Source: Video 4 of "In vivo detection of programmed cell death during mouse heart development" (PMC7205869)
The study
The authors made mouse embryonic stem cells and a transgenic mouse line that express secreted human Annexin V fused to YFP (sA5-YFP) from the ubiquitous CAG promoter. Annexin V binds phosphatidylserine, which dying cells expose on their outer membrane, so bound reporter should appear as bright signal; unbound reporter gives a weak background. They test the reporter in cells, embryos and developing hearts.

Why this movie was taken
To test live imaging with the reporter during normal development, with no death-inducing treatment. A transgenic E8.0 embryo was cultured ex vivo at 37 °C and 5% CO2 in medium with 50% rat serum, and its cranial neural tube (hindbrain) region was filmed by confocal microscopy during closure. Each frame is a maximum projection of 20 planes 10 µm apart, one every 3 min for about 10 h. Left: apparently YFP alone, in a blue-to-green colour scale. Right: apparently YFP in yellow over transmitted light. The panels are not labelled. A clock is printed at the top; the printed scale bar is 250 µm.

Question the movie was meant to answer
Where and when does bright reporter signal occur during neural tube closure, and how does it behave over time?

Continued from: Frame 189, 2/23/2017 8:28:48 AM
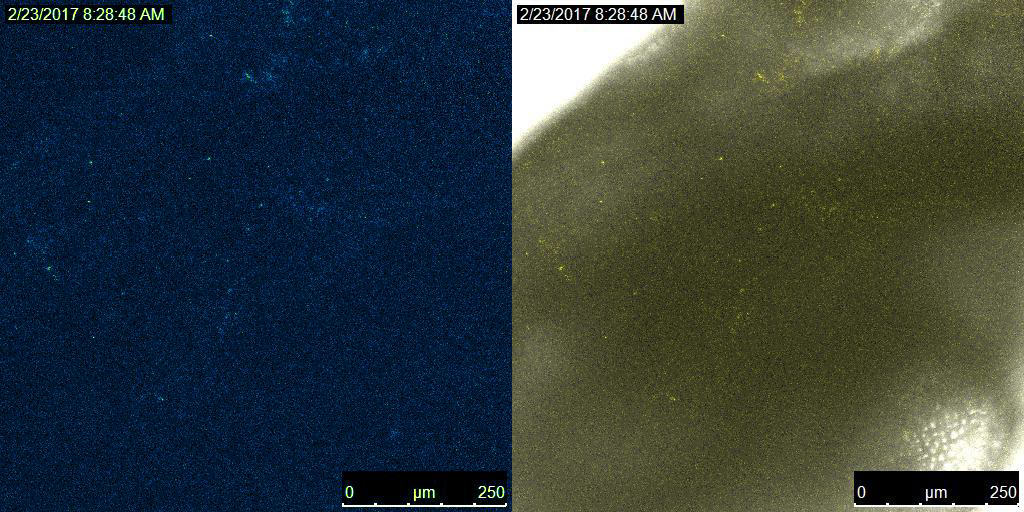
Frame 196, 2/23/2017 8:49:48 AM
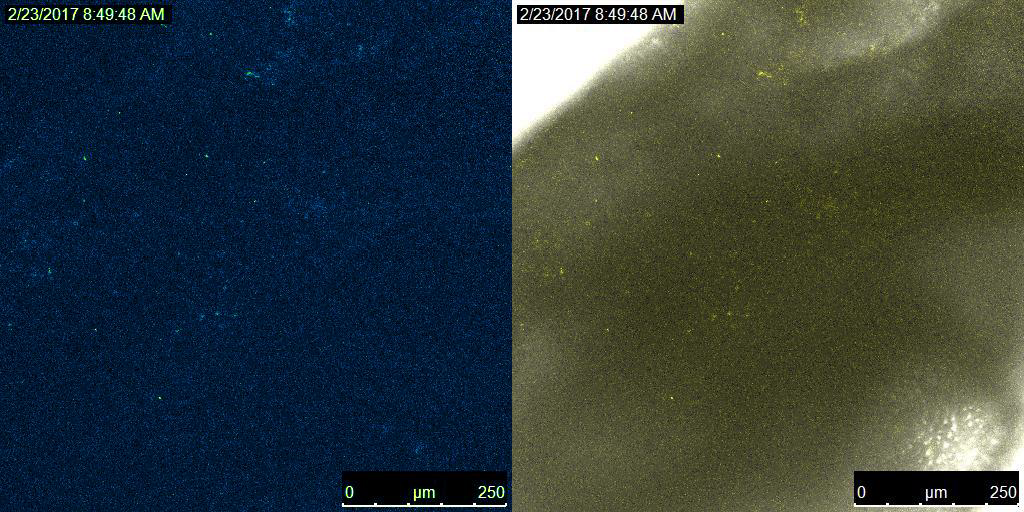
Dying cells near the lateral margin are in late breakup and clearance, and no strongly labelled large new cell appears over these 21 minutes. The diffuse patch left by one marginal death becomes harder to find, and the other's bright remnant loses its debris tail and dims by 8:46–8:49, probably through fragmentation or uptake. Compact specks nearby keep their bound sA5-YFP, so processing still varies between remnants.

The upper corpse's remains outlast these younger deaths: their scattered lobes shift shape repeatedly and end partly gathered into a bright streak about 20 µm long. Fragments turning or being moved by engulfing cells could explain this without fresh exposure. Deeper, the weak line of points is replaced by a sideways spread of small ones, possibly dispersing debris. On the opposite side, the dim cell-sized patch fades, while a second weak patch beside it becomes clearer by 8:49, possibly a small new death or a cell coming into focus. A tiny point near the margin strengthens from 8:46, too briefly to call a death.

Marginal specks shift only about 5–10 µm toward the tissue edge, consistent with slow deformation or rolling. No fold fusion is visible.

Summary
Dying cells move phosphatidylserine to their outer membrane, where secreted sA5-YFP binds and marks them until they break up or are cleared. At 11:04 PM the hindbrain already held a large labelled body at the fork of the fold bands, other whole-cell-sized corpses and scattered fragments. Much of this early signal was lost by 12:28 AM: the fork corpse became rim-labelled by about 11:40, granular by 12:28 and faint by 1:43. Meanwhile the tip of the open gap moved from about 40 µm ahead of that corpse (11:46) to about 95 µm (1:16), so the folds were probably joining from the fork outward; the tip then stalled and was lost from view after about 2:30. New deaths at separate sites raised the signal again, most conspicuously between 12:40 and 2:34. From about 3 AM breakup mostly outpaced new labelling. The embryo lurched at 4:43 and settled by about 5:22, carrying some corpses out of view. One upper corpse stayed bright until about 5:07, then fragmented. Two small clusters near the lateral margin brightened from 7:25 and faded by 8:28, and dim patches appeared on the opposite side from 7:49. Engulfment probably contributed to clearance, but no phagocytes were visible.

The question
The movie answers partly. Bright reporter occurs as scattered single bodies and small clusters, not a continuous strip: at the fork and fold margins, along the newly joined stretch (about 1 AM), in tissue lateral to the folds, in the upper tissue and later near the lateral margin (about 7:25–8:28). Signal is present from the start, falls by about 70% by 12:28 AM, recovers to a lower peak near 2:22, and is sparse by 5:58 and 8:49. Corpses typically go from compact or rim-labelled to granular, then faint, over half an hour to many hours. Early closure and deaths at its border coincide, but many deaths lie well away from the midline, so the movie does not show that death drives fusion or follows from it. Completion of closure is not seen. Rolling, depth changes and possible culture stress limit the timing, and annexin alone does not prove apoptosis.

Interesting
1. Corpse lifetimes differ widely. Some clusters fade within half an hour, whereas one upper corpse stays bright for about four hours and its remnants apparently last to the end. Engulfment or acidification may be delayed locally. The reporter might itself delay clearance, since annexin V is reported to inhibit macrophage uptake of apoptotic cells [PMC5522091]. The spread is fairly certain, its cause is not. Test with labelled phagocytes, a pH-resistant fluorophore, and corpse lifetimes in embryos with a phosphatidylserine-independent death reporter.

2. New labelled bodies often appear beside earlier ones, as in the upper group after 12:52 and along the fold margin from 2:07. Deaths may be locally coordinated, or one cell may scatter fragments. Confidence is low to moderate. Test with nuclear and caspase reporters, tracking in 3D and comparing with randomised positions.

3. Faint reporter bands trace the fold margins from 11:04 PM, and a faint seam behind the fork remains until about 4:40 AM. They could reflect trapped unbound protein, denser or overlapping tissue, or low phosphatidylserine exposure on living cells. The bands are clear early; their meaning is a guess. Test with a non-binding annexin mutant and a membrane reference label.

